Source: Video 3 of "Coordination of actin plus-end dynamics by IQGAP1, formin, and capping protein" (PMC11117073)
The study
The authors mix purified proteins on coated glass and use TIRF microscopy to watch actin filaments assemble, asking which parts of the scaffolding protein IQGAP1 act on actin. No cells are in this movie.

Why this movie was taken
It compares full-length human IQGAP1 with truncated and mutated versions. Every panel has 1 µM rabbit muscle actin (20% Oregon Green labelled; only actin is visible, shown dark on a light background), loosely anchored to the glass by biotin-streptavidin. Layout: three rows of six panels. "Actin" is the control without IQGAP1; each other panel has 75 nM of the named, unlabelled protein. FL is full length; number ranges are the residues kept; 160-end lacks the N-terminal calponin homology domain. IQ1, IQ1-2 and IQ3 carry substitutions in those IQ motifs. "BAD" is the authors' label for the C756A and C781A substitutions, in fragment 745-1450 or in the full-length protein. The printed clock runs from 60 to 850 s, about 5 s per frame. Scale bar 10 µm. Background brightness differs between panels.

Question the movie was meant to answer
How do the number, growth and arrangement of actin filaments over time compare between the different IQGAP1 proteins and actin alone?

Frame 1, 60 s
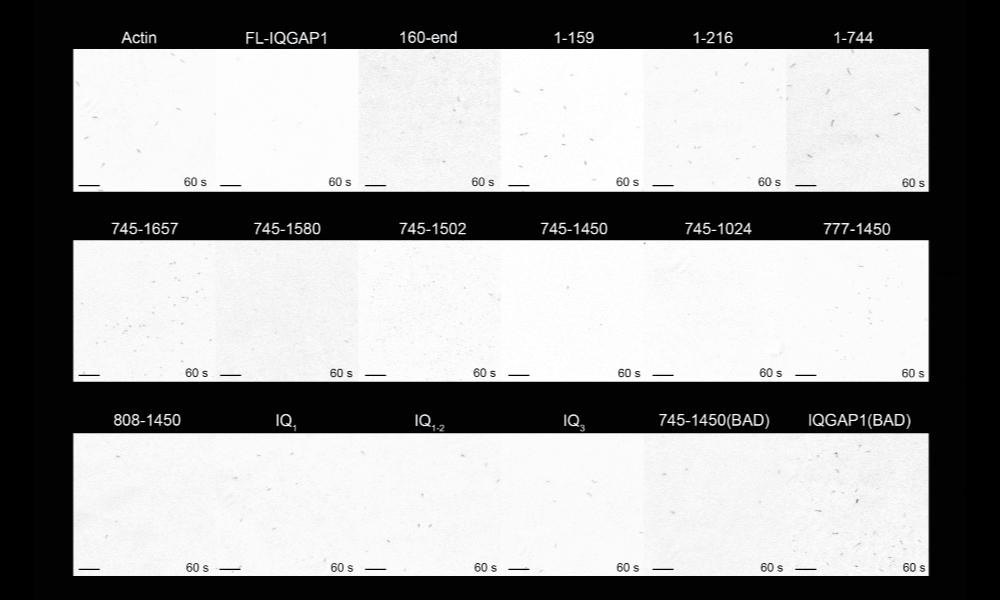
This is a reconstituted system of purified actin, with or without IQGAP1. Actin monomers form new filaments slowly, because the first dimers and trimers fall apart easily. Once a stable seed exists it elongates, mainly at its fast-growing barbed end. At 1 µM actin, rates known from other work predict roughly 10 subunits per second, or 1.5-2 µm per minute. In earlier studies, IQGAP1's N-terminal calponin homology domain bound filament sides and dimeric IQGAP1 bundled filaments, while its C-terminal half slowed barbed-end growth. The truncations and substitutions should show which residues control filament number, elongation and bundling.

Assembly has just begun. Actin alone has a handful of separate filaments, a few micrometres long at most, as expected for seeds that have grown for under a minute. The N-terminal fragments 1-159, 1-216 and 1-744 also permit short rods. FL-IQGAP1, 745-1580, 745-1450 and 745-1024 show almost no filaments, whereas 745-1657, 745-1502 and 777-1450 show mostly specks, perhaps seeds that have barely elongated. IQGAP1(BAD) already has many short filaments, unlike FL. These early differences could reflect nucleation, growth, tethering to the glass or contrast, and one frame cannot separate them. No bundles are visible yet.

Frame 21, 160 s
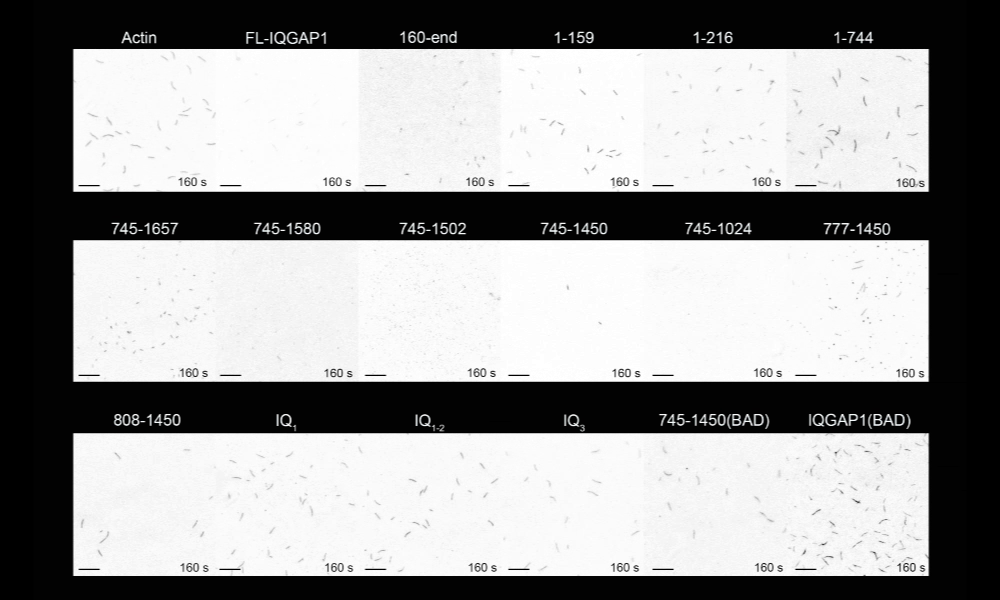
Actin is now adding subunits steadily while new seeds keep appearing. The control filaments have reached roughly 4-5 µm, are about three times more numerous and gain about 1.3 µm per minute, close to the expected rate of free barbed ends. Filaments with 1-159, 1-216 and 1-744 also lengthen, so the N-terminal half does not block elongation. With FL, about a dozen faint filaments of 2-4 µm are growing about as fast as the control's, so FL probably lowers how many seeds form or are captured more than it slows every end. By contrast, most 745-1657 and 745-1502 objects are specks or rods near 2 µm, and 160-end, 745-1580, 745-1450 and 745-1024 remain sparse or nearly empty. Such short objects suggest that seeds form but their barbed ends are slowed or capped; empty fields could also mean less nucleation or poor tethering.

With 777-1450, a few rods grow among stalled specks, perhaps because only some ends are occupied. Filaments with 808-1450, the IQ mutants and 745-1450(BAD) elongate, implicating residues near 745-807. IQGAP1(BAD) has by far the most filaments; some dark segments may be overlaps or early bundles, which this frame cannot distinguish.

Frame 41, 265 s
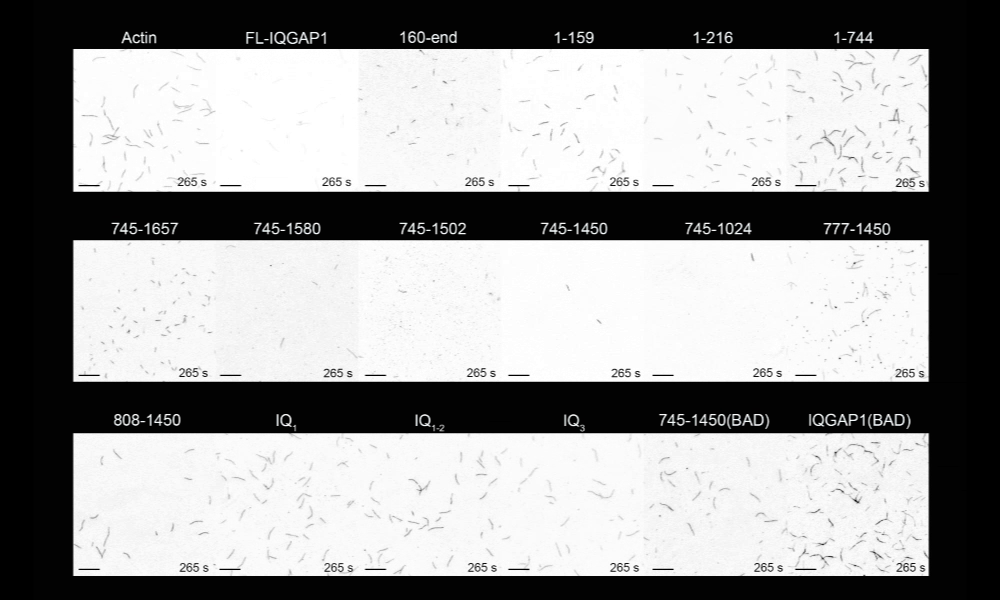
Actin continues to elongate in the control, where filaments reach about 6-7 µm, gaining roughly 2 µm, as expected of free barbed ends. The fewer FL filaments lengthen about as fast. Filaments with 1-744 become much more numerous and curved, and some shift and cross, suggesting more nucleation or capture from solution; crossing alone does not establish bundling.

With 745-1657, specks have become rods of about 3 µm, gaining only about 0.4 µm per minute, so its ends are probably slowed or intermittently capped. With 160-end, short rods also appear, but they change place within seconds, so weak anchoring may hide part of their length. Most 745-1502 specks persist, and the two 745-1450 rods gain only about 1 µm each, half as much as the control. With 777-1450, specks persist beside filaments that keep growing, which fits long-lived capping of only some ends, though some specks could be aggregates. With 745-1024, the lone rod arrives at about 250 s already 4 µm long and then shifts and turns, so it came from solution and is loosely held.

Filaments with 808-1450, the IQ mutants and 745-1450(BAD) grow much like the control. IQGAP1(BAD) forms a dense, curving population growing about 1.1 µm per minute, strengthening the case that C756 and C781 support growth suppression.

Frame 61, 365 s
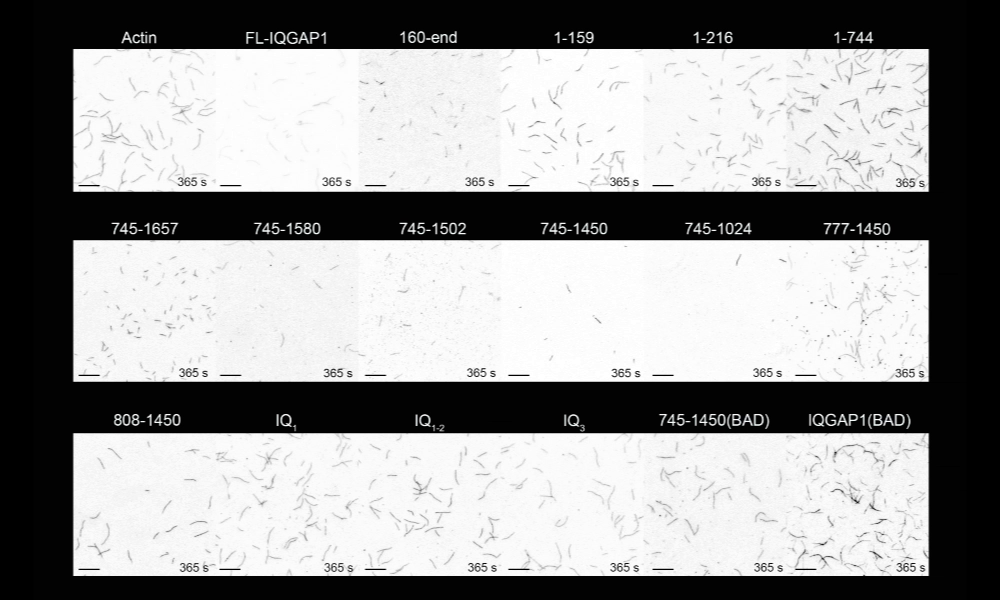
Actin filaments with free barbed ends keep elongating: those in the control now reach roughly 8-9 µm, and those with the IQ mutants, 808-1450 and 745-1450(BAD) keep pace. About 30 faint FL filaments also lengthen at the free-end rate and a first dark fork forms where some meet, so FL does not stop every end. With 745-1580, a few filaments reach 5-8 µm and elongate nearly as fast, so that fragment mainly lowers filament number.

With 160-end and 745-1657, most rods remain only 3-4 µm long, supporting slowed or intermittently capped growth, although the 160-end rods still move too much for firm rates. The two 745-1450 rods gain about 1.5-3 µm, so their ends are not stopped. Some 745-1502 specks give way to short rods, as expected if capped ends occasionally escape, while those with 777-1450 persist beside lengthening filaments. The 745-1024 rod swings and shifts while gaining about 2 µm, so it grows despite loose anchoring.

Filaments with 1-744 grow denser but keep rearranging, and one curved loop came and went, so lasting bundles are not established. In IQGAP1(BAD), a dark cluster persists as its filaments lengthen, suggesting bundling, although stable overlap could look alike.

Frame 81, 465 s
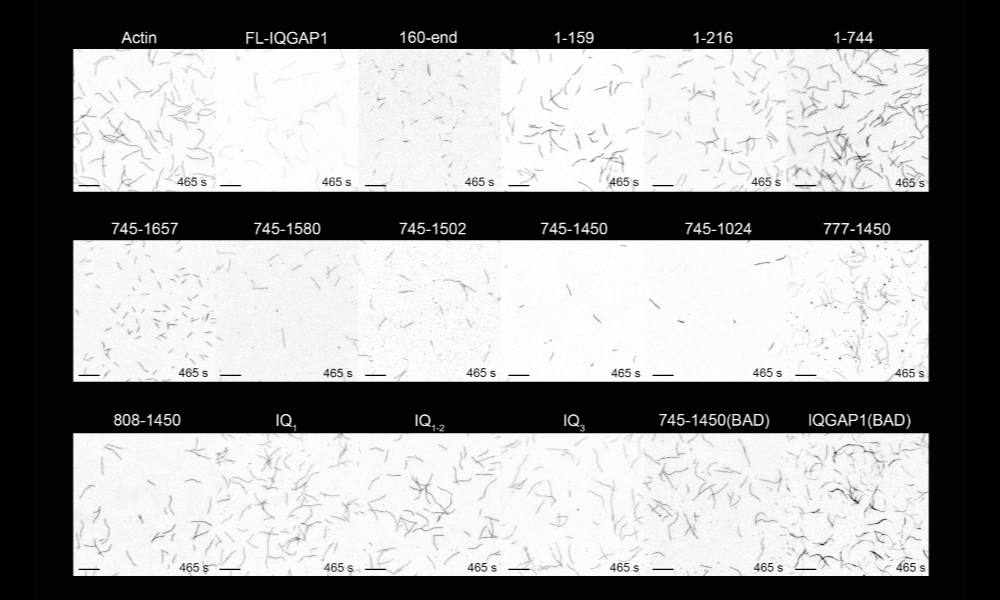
Actin keeps elongating from unhindered ends in the control, where the longest filaments reach roughly 10 µm, and with the IQ mutants and 745-1450(BAD). With 745-1657, many rods still span only about 4 µm, and 160-end rods look equally short, so filament number and elongation are separable: growth stays suppressed even where filaments are plentiful. The 745-1450 ends behave unequally: one early rod gains about 1 µm, the other is close to stalling, and newer rods gain 1.5 µm or more. A few 745-1502 filaments lengthen well beyond their neighbours, probably after their ends were freed.

With 745-1024, several rods appear abruptly, already micrometres long, then shift and pivot, pointing to capture from solution. The earlier lone rod lengthens by about 2 µm, so this fragment does not block every end, and weak attachment contributes to its sparse field.

FL filaments bend as they lengthen, and where they meet they stay joined, with a darker shared segment, as expected if FL crosslinks them. Filaments with 1-744 crowd into overlapping networks that still rearrange. In IQGAP1(BAD), dark segments and the cluster stay in place, strengthening the case for bundling without proving it, while its filaments now lengthen only about half as fast as before.

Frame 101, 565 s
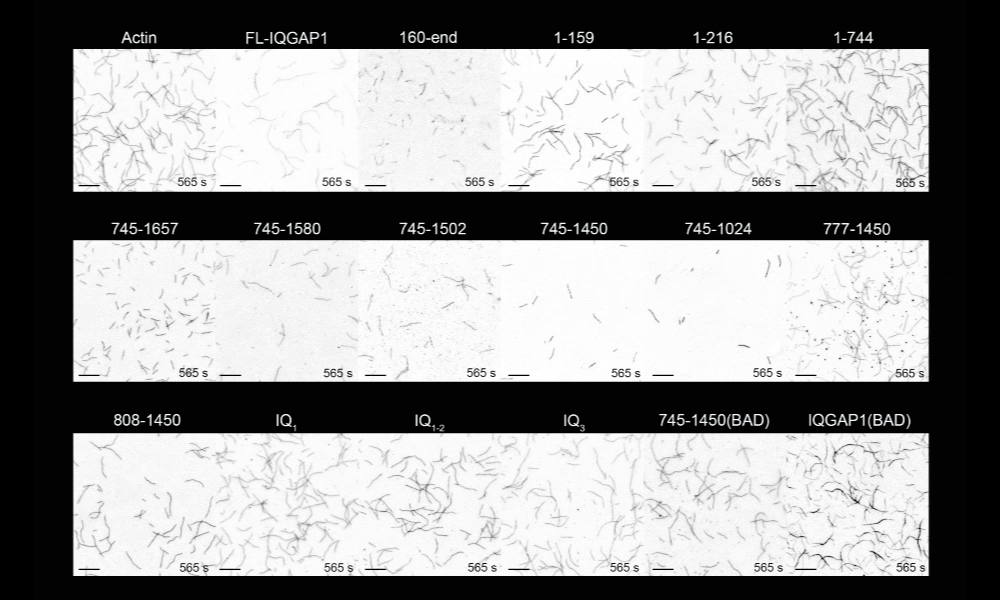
Actin keeps lengthening from free barbed ends in the control, where the longest filaments now exceed 10 µm, and in the IQ-mutant and 745-1450(BAD) panels. With FL, faint, curved filaments reach similar lengths, and their junctions persist and darken. FL's sparse field therefore probably reflects fewer seeds, fewer escaped ends or poorer capture, rather than a uniform slowing of every filament. In other work, an N-terminal IQGAP1 fragment tethered to a membrane bent actin filaments (PMC8315802), a possible source of these curves.

With 745-1657 and 160-end, most rods are still only a few micrometres long. With 745-1450, one early rod has stalled near 6 µm while its neighbours each gain 1-2 µm, as expected of end blocking that is long-lived but uneven. With 745-1024, rods swing on tethers and the longest gains under 1 µm, while short ones arrive and move or leave, so its growth may be slowed as well as its anchoring weak.

With 1-744, dark overlaps form, then disperse as filaments slide, which argues against stable crosslinks; why is unclear, because one review assigns dimerization to internal repeats that precede the IQ motifs (PMC3296274). Dark segments with IQGAP1(BAD) stay put, as expected for bundles, though overlap remains possible.

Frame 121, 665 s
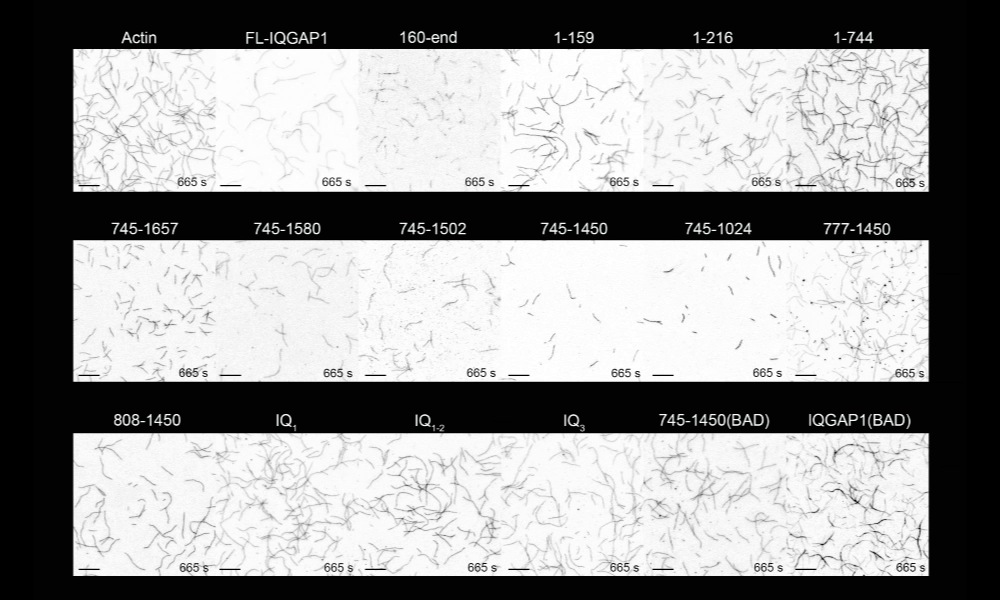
Actin is still elongating where barbed ends are free, so monomer has not visibly run out. Control filaments, many now beyond 10 µm, fill the gaps between neighbours, and those with the IQ mutants and 745-1450(BAD) also extend. The 808-1450 field stays sparser, yet its individual filaments lengthen at about 1.2 µm per minute, as free ends do; this fragment therefore lacks visible end inhibition and probably has fewer captured seeds.

With 745-1024, more short rods collect and keep swinging, while the long-lived pair gains about 1-2 µm, somewhat less than the roughly 2 µm expected of free ends. That supports slowed growth alongside loose anchoring. One 745-1450 rod remains stalled while several others gain 1.5-3 µm, and most 745-1657 rods remain near 5 µm. With 777-1450, specks persist as neighbouring filaments lengthen, so end blocking, if that explains the specks, is still uneven.

FL filaments join into forked, darkening strands that barely move, whereas filaments with 1-744 become denser but their crossings keep shifting, as expected of crowding without stable crosslinks. Those with 1-159 also shift, although several lie side by side in a dark group for a time. IQGAP1(BAD)'s darkest segments stay fixed, still consistent with bundles, and many of its established filaments have nearly stopped lengthening.

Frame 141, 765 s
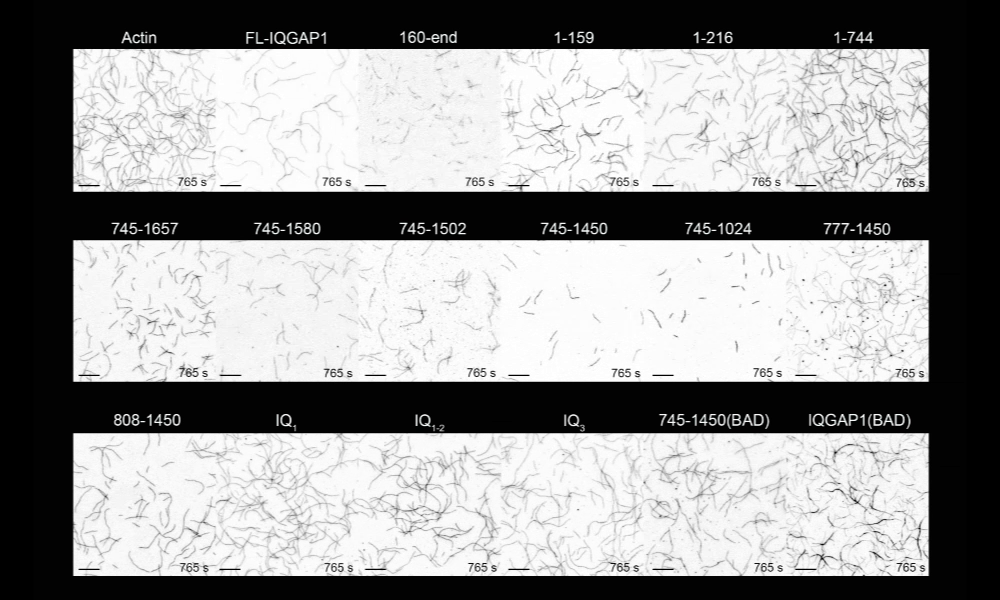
Free barbed ends keep adding subunits, so the populations diverge further: control filaments, many now 10-15 µm long, interlace across the glass. Those with the IQ mutants and 745-1450(BAD) also extend. The fewer FL filaments lengthen into long curves and join side by side into darker, forked strands that stay fixed, as expected of bundling. FL therefore seems to limit how many ends grow or are captured more than it slows every one, while still crosslinking filaments.

Growth suppression persists with 160-end and 745-1657, whose isolated rods stay near 5 µm or shorter even though the control shows that polymerizable actin remains. With 745-1450 it is uneven: some rods are stalled while others reach 8-10 µm. With 745-1024, rods keep collecting and pivoting. One about 6 µm long swings from horizontal to vertical within about 20 s without lengthening, as expected of thermal motion about a single tether with a capped end.

The 777-1450 specks stay fixed among growing filaments; such stability fits long-lived capping but also aggregates. Filaments with 1-744 still shift as they crowd, whereas IQGAP1(BAD)'s darkest segments hold position, suggesting bundling. Its established filaments add little length, however, while faint new ones fill the gaps, so the substitutions did not keep every end growing in this field.

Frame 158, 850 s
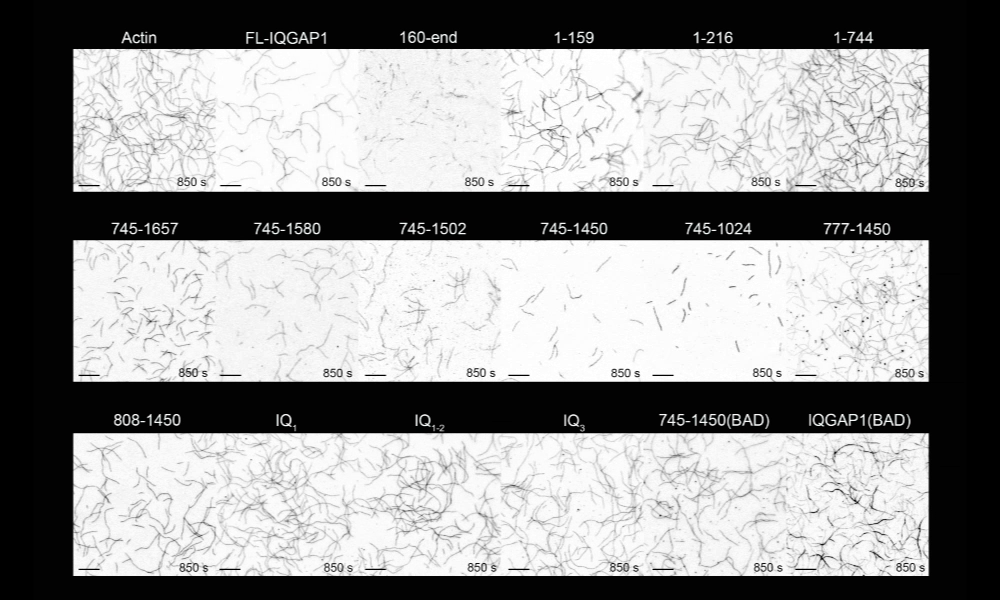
Actin is still polymerizing at the end of the movie. Control filaments lengthen into an already crowded mesh, so monomer depletion does not explain the short rods elsewhere. With 745-1657 and 160-end, rods of about 3-7 µm are plentiful, as expected of lasting barbed-end inhibition, although the 160-end rods still change place between frames and may be longer than they look. With 745-1450 some rods stay stalled beside longer ones. Many of the few 745-1580 filaments are long, so that fragment limits number more than growth.

The lower 745-1024 rod repeatedly tilts and rights itself at a constant 6 µm or so, while longer rods near the top reach about 10-12 µm. This fits pivoting about tethers and uneven end blocking, but no fragment is visible to confirm where it binds. The 777-1450 specks persist among long filaments.

Filaments with the IQ mutants and 745-1450(BAD) end up long and, in most fields, only somewhat less dense than the control, supporting a role for the IQ region and C756/C781 in suppression. FL filaments have merged into dark, forked, immobile strands, and IQGAP1(BAD)'s dark segments are equally fixed, while 1-744 crossings shift. Both full-length proteins therefore probably bundle filaments, so the substitutions seem to spare bundling; but established IQGAP1(BAD) filaments hardly lengthen, which loss of end inhibition alone would not predict.

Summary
Actin seeds form slowly, then elongate mainly at their barbed ends. In the control, a few short filaments at 60 s grew at about 1.3 µm per minute, reached roughly 6-7 µm by 265 s and 10 µm by 465 s, and formed a crowded mesh by 850 s, so monomer never visibly ran out. The N-terminal fragments 1-159, 1-216 and 1-744 allowed growth; 1-744 filaments became dense, but their crossings kept shifting.

Filaments stayed few or short with most constructs containing 745-1024, but not in the same way. With 745-1657, many rods grew at only about 0.3-0.5 µm per minute; 160-end rods were also short but moved constantly. With 745-1450, some rods stalled while others grew at roughly 0.7-1 µm per minute. 745-1502 began as specks, some of which gave way to long filaments. 745-1580 left few filaments that grew nearly as fast as the control's. Rods with 745-1024 arrived from solution and pivoted on tethers. FL gave few filaments, but these grew at the free-end rate, curved, and joined into dark, forked, fixed strands.

The IQ mutants, 808-1450 and 745-1450(BAD) elongated much like the control. IQGAP1(BAD) filaments were numerous from 60 s and grew well until about 265 s, but then slowed and hardly lengthened late on; their dark segments stayed fixed.

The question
Partly answered. Filament tracking shows slow growth with 745-1657, slowed or uneven growth with 745-1450 and 745-1024, and near-control growth with the IQ mutants and 745-1450(BAD). Growth suppression therefore probably depends on the IQ region together with C756/C781. 777-1450 mixes specks with long filaments; 808-1450 has fewer filaments that elongate normally. FL mainly lowers filament number here; another movie of the study shows an FL-bound end pausing and then growing on.

Number is less certain, because seeding, capture and contrast all affect it. For arrangement, the 465-850 s frames favour bundles with FL and IQGAP1(BAD) and shifting overlap with 1-744. Another movie of the study, comparing FL doses, shows the same dark, forked strands with FL and not with actin alone. Single fields without visible IQGAP1 cannot locate its binding or separate slow growth from capping.

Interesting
1. FL leaves few, long, immobile filaments, whereas 160-end leaves many short, mobile ones. The N-terminal region may hold filaments together and near the glass, or change how the C-terminal half meets filament ends. The contrast is clear; the cause is uncertain, because loosely held rods can look short. Replicates with per-filament growth rates and pre-formed, firmly anchored, labelled seeds would separate seeding, anchoring and elongation.

2. Fixed specks with 777-1450 persist from 265 to 850 s among growing filaments and darken by roughly half. They could be seeds with long-lived caps, or aggregates that gather actin; filaments growing over them could also add signal. I am confident they persist, but not what they are. Labelled 777-1450 would show whether it sits on the specks, and washing it out with fresh actin would show whether they resume growth.

3. IQGAP1(BAD) has more filaments than actin alone at 60 and 160 s, yet its established filaments nearly stop lengthening by 565-850 s while filaments with 808-1450 and the first IQ mutant extend by micrometres. Losing end inhibition should only restore control numbers and growth, so the mutant may also promote seeding or capture, and its bundles, local monomer use or residual end binding may later limit growth. Confidence is moderate, from one field. Bulk pyrene assembly plus a dose series, and fresh monomer added late, would test this.

